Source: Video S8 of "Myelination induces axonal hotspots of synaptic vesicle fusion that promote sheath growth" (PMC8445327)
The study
The authors image single neurons in the spinal cord of living, paralysed zebrafish larvae to ask when and where synaptic vesicles fuse along axons, and how this relates to myelination.

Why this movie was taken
It tests a chemogenetic tool. One reticulospinal axon co-expresses TRPV1-tagRFP (a rat cation channel opened by capsaicin, used to excite neurons; not shown) and SypHy (synaptophysin with four pHluorins, quenched inside acidic vesicles and fluorescent when a vesicle fuses; some residual surface signal outlines the axon). These neurons have a main axon and collateral branches bearing presynaptic terminals. Top pair: before capsaicin (pre-csn); bottom pair: during 1 µM capsaicin (+csn), re-imaged after about 10 min of equilibration. In each pair, upper strip is raw fluorescence (F), lower is ΔF/F, in false colour. Clock in min:sec; imaging about 1 Hz; scale bar 5 µm. Exact age is not stated. A closing still carries author-added arrowheads for annotated events.

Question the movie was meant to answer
Does SypHy activity along the axon and its branches differ between the two conditions, and if so how and where?

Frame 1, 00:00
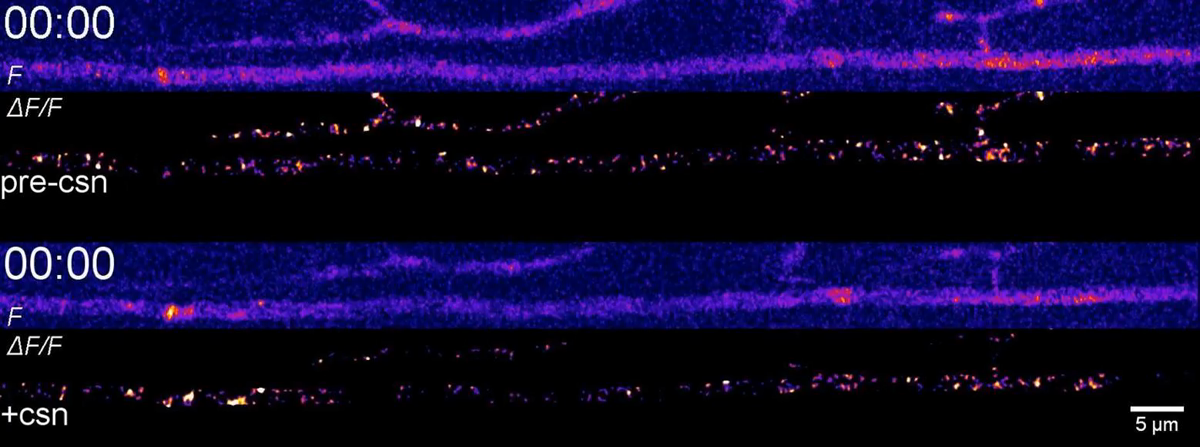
This reticulospinal neuron, a hindbrain cell that drives spinal circuits, sends a main axon along the cord and thin collaterals off it toward its targets. Action potentials normally open presynaptic calcium channels, and the calcium entering triggers vesicles to fuse and release transmitter. Fusion exposes SypHy's lumenal pHluorins to neutral extracellular pH, so they brighten; they then dim as the protein is retrieved and re-acidified, or spreads along the membrane. Capsaicin should open TRPV1, let in sodium and calcium and depolarise the axon. Calcium entering through TRPV1 itself could also promote fusion, so any extra events need not all follow spikes.

At the start of both recordings, residual surface SypHy outlines a continuous axon and its collaterals, with a few brighter spots that are probably standing pools of surface or poorly acidified reporter. Before capsaicin, ΔF/F is fine, scattered speckle along axon and branches, which looks more like pixel noise than fusion. In capsaicin, one stretch of main axon already holds a bright spot and neighbouring patches, with coherent ΔF/F signal over some of them, suggesting recent or ongoing fusion in the shaft. The spot itself has a dimmer counterpart before the drug, and a single frame cannot show onset. The collaterals look fainter than before, perhaps from bleaching or a focus shift.

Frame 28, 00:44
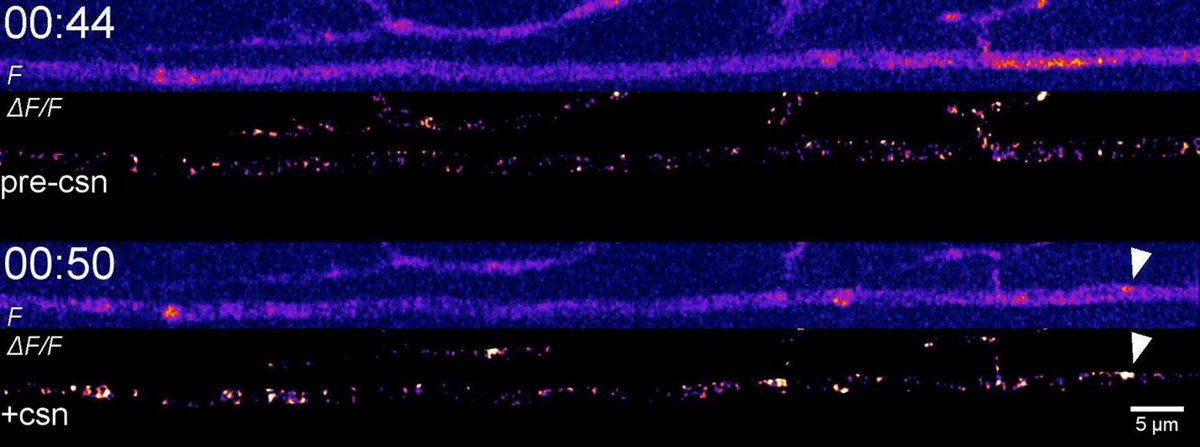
In capsaicin, the main axon appears to fuse vesicles repeatedly at one small shaft site, the one the authors mark. SypHy peaks there briefly around 00:29–00:33, falls most of the way back by 00:40, then jumps at 00:44 and stays high to 00:50 in both F and ΔF/F. A short event followed by a stronger one, at a spot that does not move, fits exocytosis, clearance by retrieval or membrane spread, then new fusion, probably at a local release hotspot. One collateral gains a compact patch abruptly at about 00:42 and still holds it at 00:50, as a terminal that has begun releasing would. Other coherent ΔF/F patches come and go along the shaft.

Before the drug, ΔF/F stays mostly speckled, with a few small spots, including one near a collateral base. The distant shaft beside that collateral brightens broadly and slowly with only patchy ΔF/F, so surface build-up or a focus shift seems likelier than discrete fusion.

The bright spot I linked to recent fusion persists, dimming slightly, without a matching ΔF/F patch, so it is probably a standing pool. TRPV1-driven excitation is plausible, but spikes are not measured.

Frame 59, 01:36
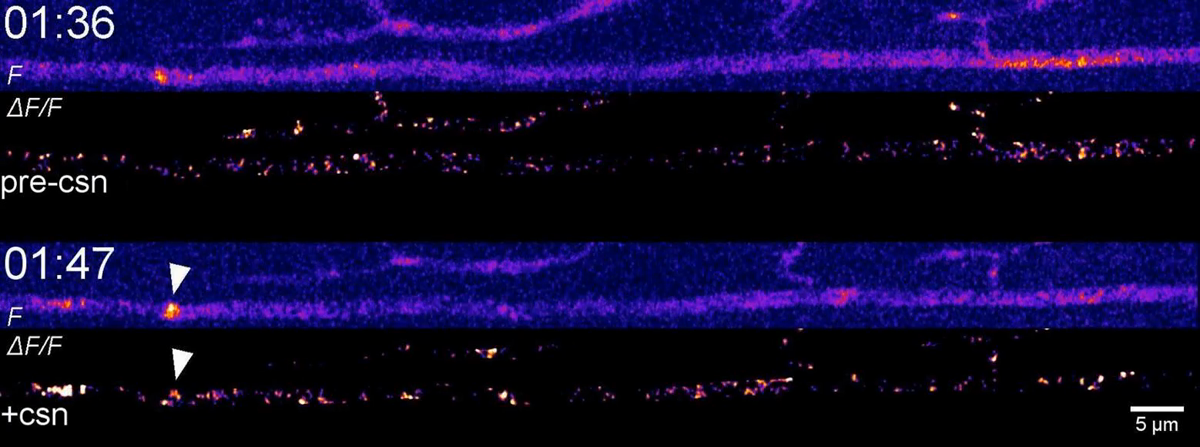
In capsaicin, the main axon keeps adding SypHy signal at several shaft sites, out of step with one another. The first marked site keeps its place and stays above baseline, fluctuating, until it fades at about 01:47. That bout of about a minute outlasts the roughly 15 s over which SypHy is internalised and re-acidified at zebrafish ribbon terminals (PMC6598641), so repeated fusion at a local hotspot is likelier than one event, unless this axon clears reporter more slowly.

The bright spot I called a standing pool brightens from about 01:14, with some ΔF/F, and the authors mark it at 01:47. New fusion is therefore probably being added to standing reporter, whose high baseline would keep ΔF/F modest. Organelle movement remains possible. In the shaft beyond it, one focus stays fixed from about 01:20 while a neighbour little more than 1 µm away flickers. The collateral patch holds through the whole interval at one place, so activity is not confined to the shaft.

Before the drug, a collateral gains a coherent patch with matching F from about 00:54, clear by 01:04–01:19 and again by 01:34. Branches therefore probably release at baseline. Shaft ΔF/F is mostly speckle, with a patchy rise over the distant bright stretch. Asynchronous sites suggest probabilistic local release, whether driven by spikes or by TRPV1 calcium entry.

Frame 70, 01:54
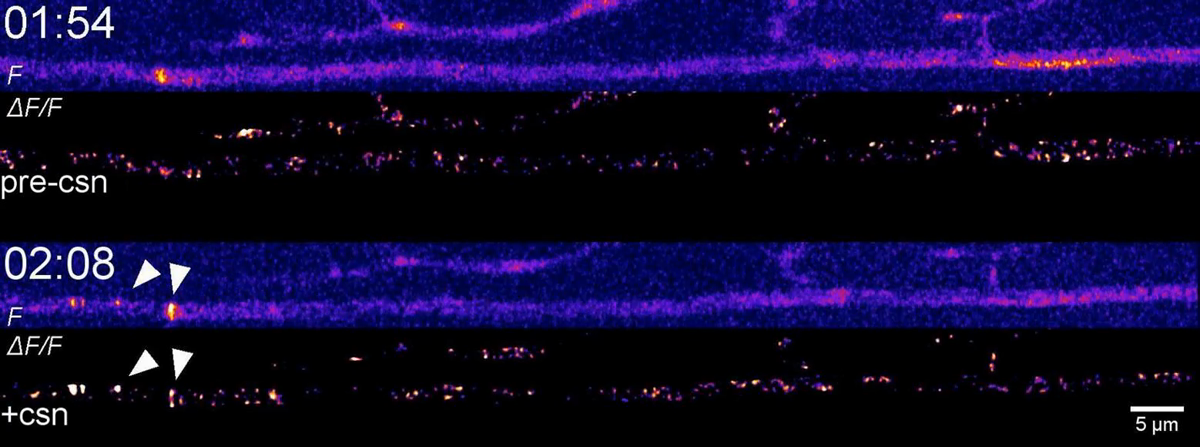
In capsaicin, the main axon shows faint SypHy foci in the stretch between the two active regions, and the authors mark this stretch at 02:08. The foci appear from about 01:55 and change position by up to about 3 µm from one moment to the next, so a wandering, poorly acidified organelle or several brief fusions fit better than one fixed release site. Beyond them, one shaft focus keeps its place while its close neighbour fades by 01:53 and returns by 01:58, as repeated release side by side would produce. The large marked spot rises further in F, with fluctuating ΔF/F, fitting intermittent fusion onto a standing pool. The active collateral ends its bout of about 80 s by 02:06 with a quick drop, as when release stops and reporter is retrieved or spreads.

Before the drug, the active collateral patch stays bright to 01:54 with matching F, though it has slid 1–2 µm along the branch since it appeared. Sustained or repeated baseline release would explain it, and so could slow organelle movement. The shaft spot at the place of the large pool also brightens in F by 01:46 with little ΔF/F, so the pool gains a little reporter at baseline or shifts slightly in focus.

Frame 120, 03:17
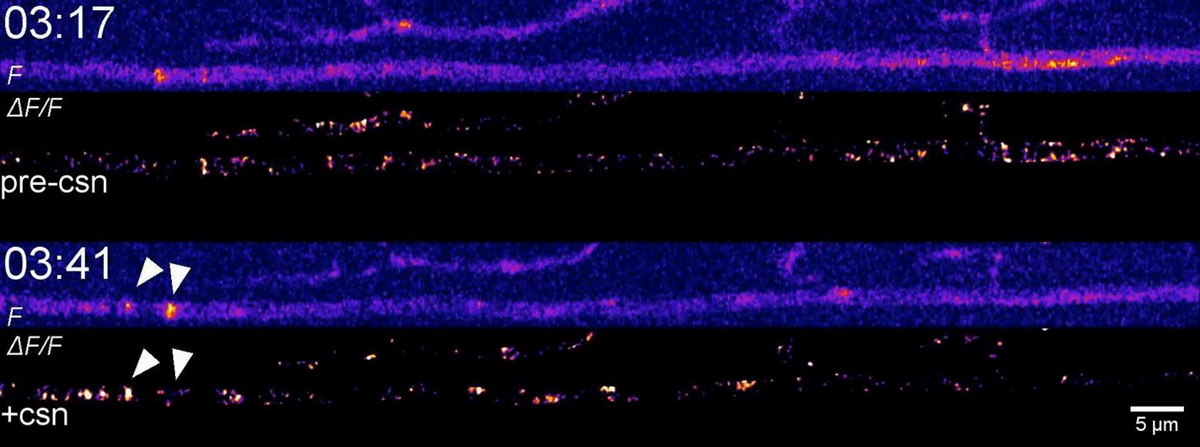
In capsaicin, the main axon holds a SypHy focus in the recently marked stretch from about 02:13 to 03:41 without a gap. The focus settles by 02:25, drifts slightly less than 1 µm away from the large pool and back, and fluctuates in brightness. Retrieval alone would have dimmed it over this time, so repeated fusion across a small release zone fits, as does a tethered organelle that stays poorly acidified. The large neighbouring spot follows a different course: its ΔF/F is strongest around 02:43–02:58 and has roughly halved by 03:41 while F stays bright. This supports transient fusion added to a standing pool, with some reporter perhaps spreading along the membrane. By 03:41, scattered shaft sites farther along also show coherent ΔF/F, some with faint F spots, so activity is probably not confined to the marked region.

Before the drug, the active collateral patch fades after about 02:10, while another stretch of collateral gains ΔF/F by 03:04–03:17. In the shaft, one focus stays almost still from about 02:00 to 02:50, about 13 µm from the pool's position, as baseline fusion or a paused organelle would. Another focus, nearer the pool's position, glides nearly 2 µm toward it between 02:45 and 03:17, which fits slow transport better than fusion. The unstimulated axon therefore already has both mobile and stationary foci.

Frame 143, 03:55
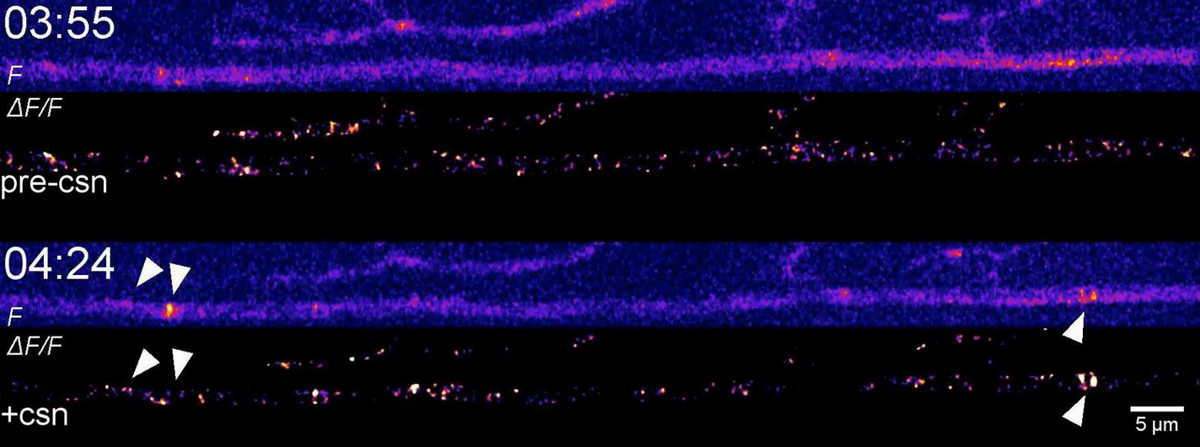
In capsaicin, the main axon probably starts fusing vesicles at a distant shaft site, beyond the collateral branch points. Weaker ΔF/F patches flicker through this stretch before, and by 04:24 SypHy forms tight foci in both F and ΔF/F, where the authors mark them. F also rises broadly nearby around 04:09–04:16, and the brightest focus shifts about 1 µm, so membrane spread, a small focus shift or organelle movement may contribute. This stretch held the bright standing pool before the drug, so surface reporter may accumulate where fusion recurs.

The earlier marked focus dims by 04:01 but partly recovers by 04:16, as renewed fusion or fluctuating acidity would produce. The large spot stays bright. An unmarked shaft site about 14 µm from it switches on at about 04:10 with matching F and ΔF/F and does not move, a good candidate for local fusion. A mid-shaft focus instead drifts about 3 µm toward the large pool between 03:46 and 04:23, which looks like slow transport.

Before the drug, branches keep flickering. The gliding shaft focus comes within about 2 µm of the pool's position by 03:48, then stops and stays weak, so that signal marks an arrival more than baseline fusion.

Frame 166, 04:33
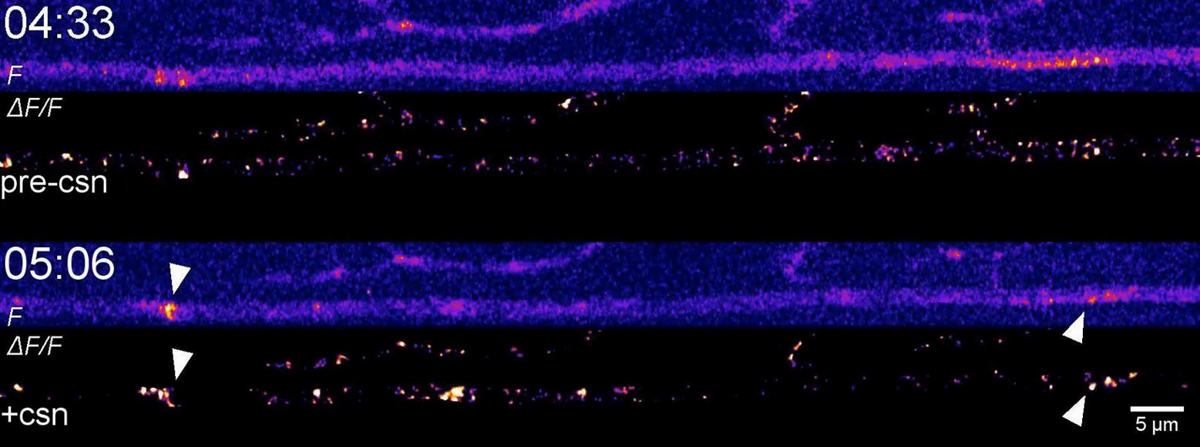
In capsaicin, the main axon probably moves a SypHy-bright body into the flank of the large pool. The focus marked beside the pool flares in place at 04:29–04:36, in F and ΔF/F, then disappears there as a compact focus appears about 1.5 µm closer to the pool by 04:40. By 04:50 that focus lies a further 1 µm in, and it rests against the pool's flank to 05:06. Stepwise one-way movement of something that stays compact fits a poorly acidified organelle better than membrane spread, although fusion at successive sites is possible. An unmarked mid-shaft focus also behaves as mobile: it brightens almost in place to 05:01, then lies about 1–2 µm back toward the collaterals by 05:06. The shaft site that switched on at 04:10 does neither, holding position with matching F and ΔF/F, so it remains the better case for local fusion. The distant site stays bright to about 04:50, then weakens as small foci appear farther along.

Before the drug, the focus that glided to within 2 µm of the large pool's position brightens abruptly at 04:32–04:33 with matching ΔF/F, while collaterals flicker. Sudden brightening of a stationary focus makes baseline shaft fusion likely, so capsaicin may be intensifying release at sites that were already competent.

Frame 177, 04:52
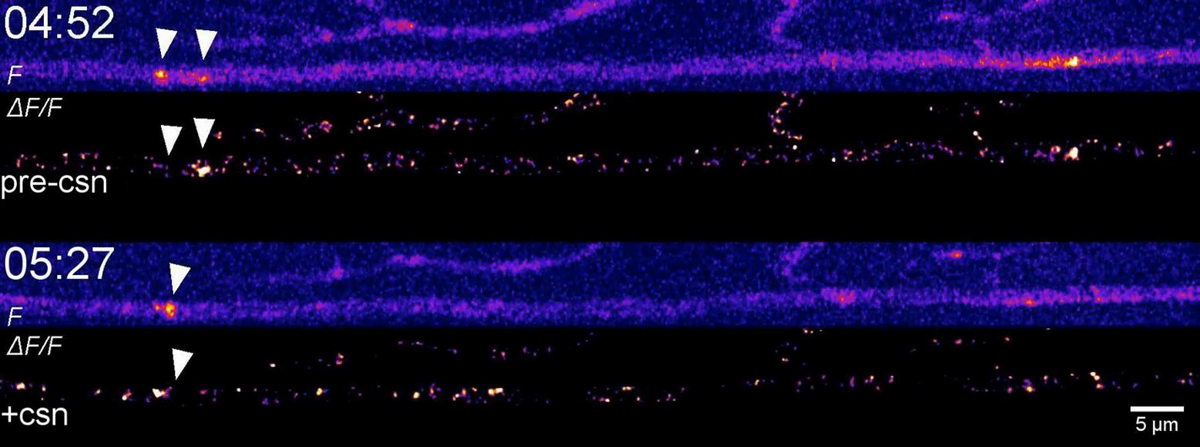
Before capsaicin, the main axon now probably fuses vesicles at shaft sites, which strengthens the case for baseline release. The spot at the large pool's position jumps in F at 04:40, within two or three frames, and the authors mark it; it stays bright with little ΔF/F, as reporter added to a high baseline would. Its neighbour 2 µm away fades by 04:45, so the jump could also be that neighbour's reporter arriving. A focus about 4 µm from the first spot builds from 04:48 and is strong in F and ΔF/F at 04:52, where they add a second mark; new fusion, membrane spread or an arriving organelle would fit. The distant bright stretch, which I had read as a stable pool, also gains a compact, unmarked spot, with clear ΔF/F by 04:52, so fusion probably adds to it too.

In capsaicin, the mid-shaft signal separates into several foci by 05:10, and from 05:14 another lies about 4–5 µm farther toward the collaterals, so these look more like several mobile bodies than one spreading patch. The fixed shaft site fades by 05:23 after just over a minute, as retrieval after fusion stops would produce. The marked distant site fades by 05:27 while a focus nearer the branch point remains. The large pool persists.

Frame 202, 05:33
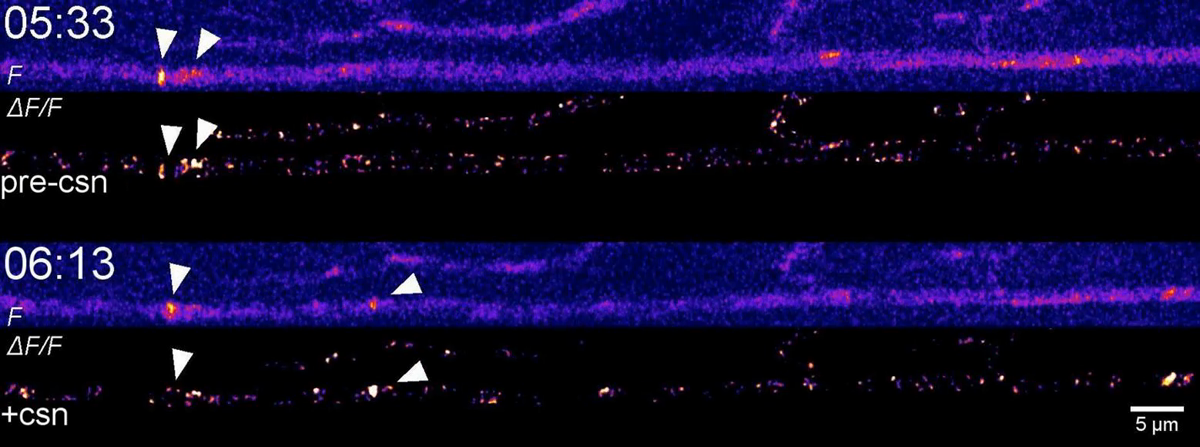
In capsaicin, the main axon now probably carries a SypHy-bright organelle along its shaft. Two mid-shaft foci, one of which has been gliding toward the large pool, come together as a broad patch by 05:34. A compact focus then forms, runs about 6 µm toward the large pool between 05:42 and 05:53 at roughly 0.5 µm/s, and stays still from about 05:56 to 06:13, with the authors' mark following it. Membrane diffusion should widen and dim the signal, and at zebrafish ribbon terminals SypHy diffuses at only about 0.01–0.04 µm²/s (PMC6598641), too slowly for this run. One guess is that fusion came first and the retrieved membrane was transported before it re-acidified; fresh fusion at successive sites is less likely. Organelle movement therefore deserves weight for other drifting foci.

A collateral brightens at its bend near the base at 05:40–05:45 and is dim again by 05:50, better fitting brief fusion. From 05:42 a bright focus enters at the far end of the imaged shaft and moves about 3 µm toward the collaterals by 06:13, so it too is probably carried.

Before the drug, the first marked spot stays bright. The second marked focus holds its place to about 05:23, then slides about 2 µm toward the first by 05:33, so movement occurs without TRPV1 activation.

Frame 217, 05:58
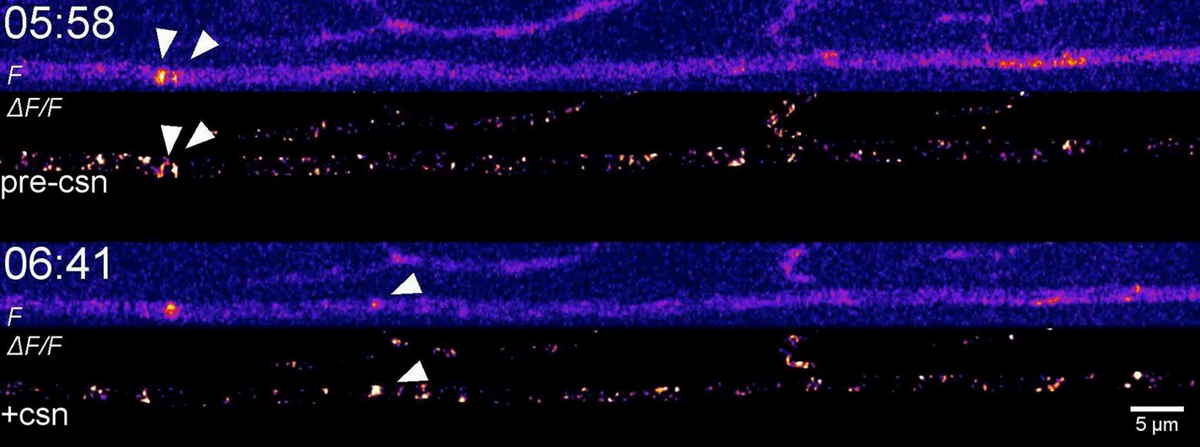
In capsaicin, the main axon probably now holds the SypHy-bright body I described as transported: it stays at the marked mid-shaft position from 06:13 to 06:41 with little net loss of F or ΔF/F. A halted organelle that is not yet re-acidifying would do this, although release balanced by retrieval at a fixed site would look the same.

The large pool dims to roughly half its added signal by 06:24, after the authors end its mark, so reporter added there is probably being retrieved or spreading. Several foci 3–8 µm beyond the pool are present together at 06:15–06:19, and only the nearest remains strong at 06:21–06:24. Because they coexist, they are separate brief fusions or separate organelles, not one body travelling into the pool. The far-end focus moves a further 2 µm or so toward the collaterals by 06:34 and weakens. One collateral brightens weakly at 06:41, too late to judge its decay.

Before the drug, the second marked focus slides about 1 µm closer to the first, and the pair is bright in F and ΔF/F at 05:55–05:58. Merging of a mobile body with the standing spot would explain the gain, and renewed fusion at this baseline hotspot could add to it.

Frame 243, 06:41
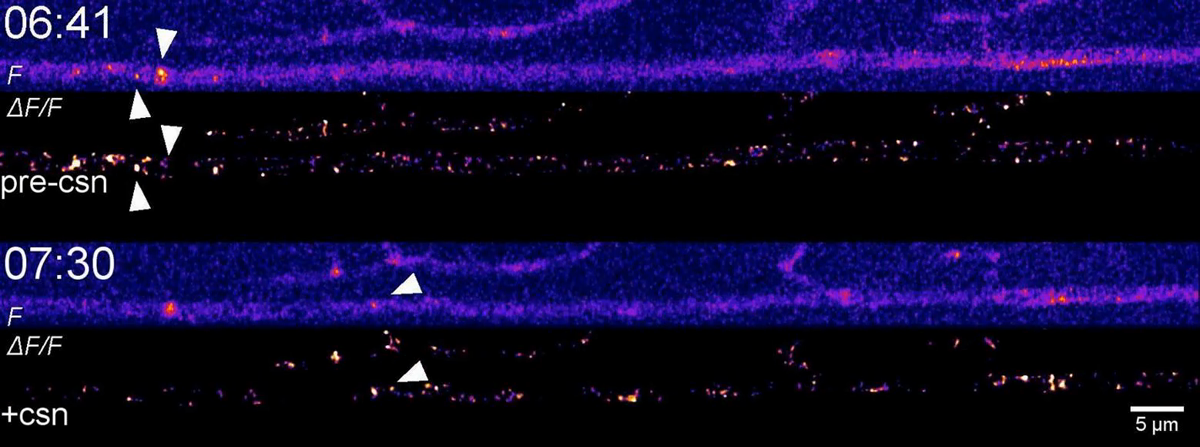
In capsaicin, the halted mid-shaft body keeps its place and loses SypHy signal only slowly: it is compact in F and ΔF/F to 07:05 and still clear at 07:30, at about three-quarters of its earlier brightness. That is far slower than the roughly 15 s internalisation and re-acidification measured at zebrafish ribbon terminals (PMC6598641), so it fits a halted organelle that acidifies slowly, or continued release that nearly balances retrieval. The large pool returns to about its starting brightness by 06:54, suggesting that its added reporter has cleared. The collateral that brightened at 06:41 is dim again by about 06:52, so brief fusion is possible there. Another collateral, active earlier around 04:46–05:53, rebuilds from about 07:11 into a compact spot with matching ΔF/F at 07:30, as renewed fusion at a terminal would produce. The distant shaft keeps small foci.

Before the drug, the second marked focus slides into the first marked spot by about 06:18, and that spot is brightest in F at 05:58–06:20, then fades. Several foci on the opposite side shift about, and one slides away from the hotspot. At 06:41 the authors mark a focus about 2 µm from the first spot. Mobile organelles converging on this hotspot explain much of the activity, although fusion there is still likely.

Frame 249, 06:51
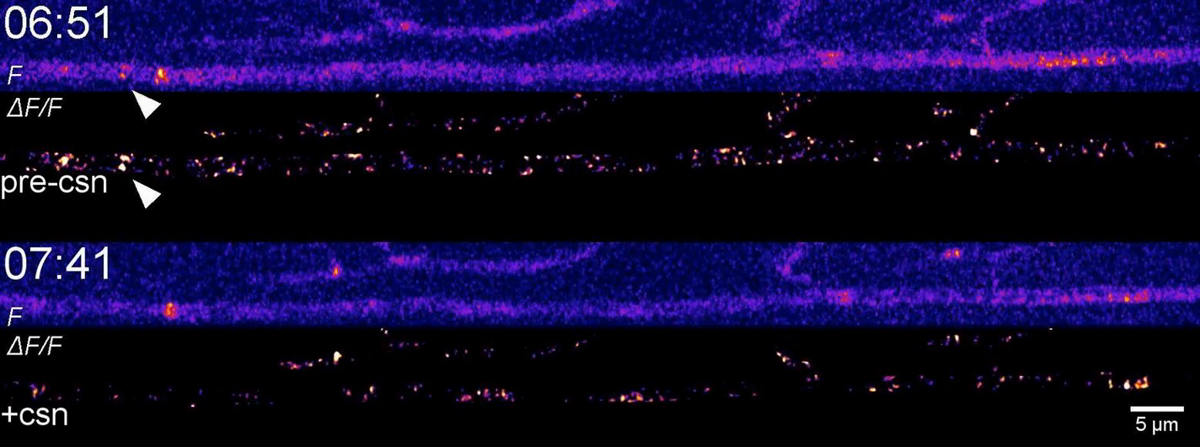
Before capsaicin, the main axon brings two SypHy foci together beside the baseline hotspot. At 06:39 they lie about 3.5 µm apart on the side away from the earlier neighbour; they approach each other, the authors mark one of them, and by 06:48 a single, brighter focus stands between them, about 3.5 µm from the first marked spot. F and ΔF/F jump together as they meet and remain high to 06:51. Two poorly acidified organelles meeting would fit best, though fresh fusion at the meeting point could add to the jump. The first marked spot stays bright with little ΔF/F, still suggesting a slowly cleared pool.

In capsaicin, the halted mid-shaft body stays in place and fluctuates in F and ΔF/F through 07:41, continuing its slow loss without disappearing. Such fluctuation does not require new fusion. The active collateral remains bright, with a brief dip, as sustained release would produce. By 07:41 distant foci appear about 6 µm farther along, through new fusion or fast transport.

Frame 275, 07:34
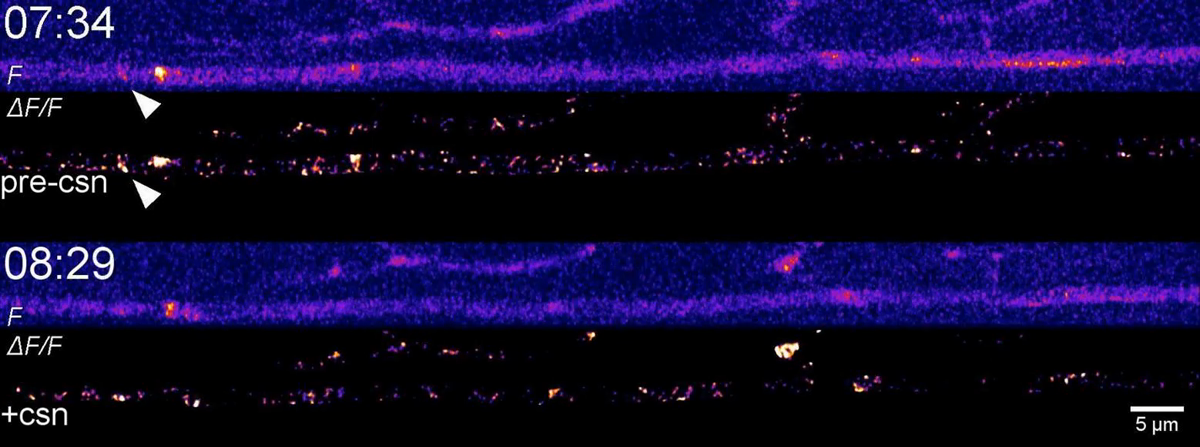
In capsaicin, a collateral now probably fuses many vesicles, or several sites release close together, at its bend near the base: small ΔF/F foci flicker there at 08:14–08:18, signal jumps at 08:21, and by 08:29 it fills a patch about 2 µm across, brighter in F and ΔF/F than earlier events on this branch. This fits a presynaptic terminal with a larger ready supply of vesicles than the shaft sites, though terminal size is not shown. The previously active collateral weakens by 08:07 and recovers only slightly.

The halted mid-shaft body fades to baseline in place by about 08:10, after more than two minutes at rest, as a stopped organelle finally acidifying, or a release site falling silent, would. At the near end of the main axon, a focus seen at 08:01 is replaced within seconds by one about 3 µm farther from the large pool, which lasts to about 08:23, so fast transport competes with separate fusions.

Before the drug, the first marked spot brightens with matching ΔF/F from 07:17 to 07:34, suggesting new fusion onto its standing pool. The newest marked focus holds its position and brightness, while another slides nearly 4 µm away from the hotspot by 07:09. A separate shaft spot brightens by 07:22–07:34, so baseline activity is not confined to this hotspot.

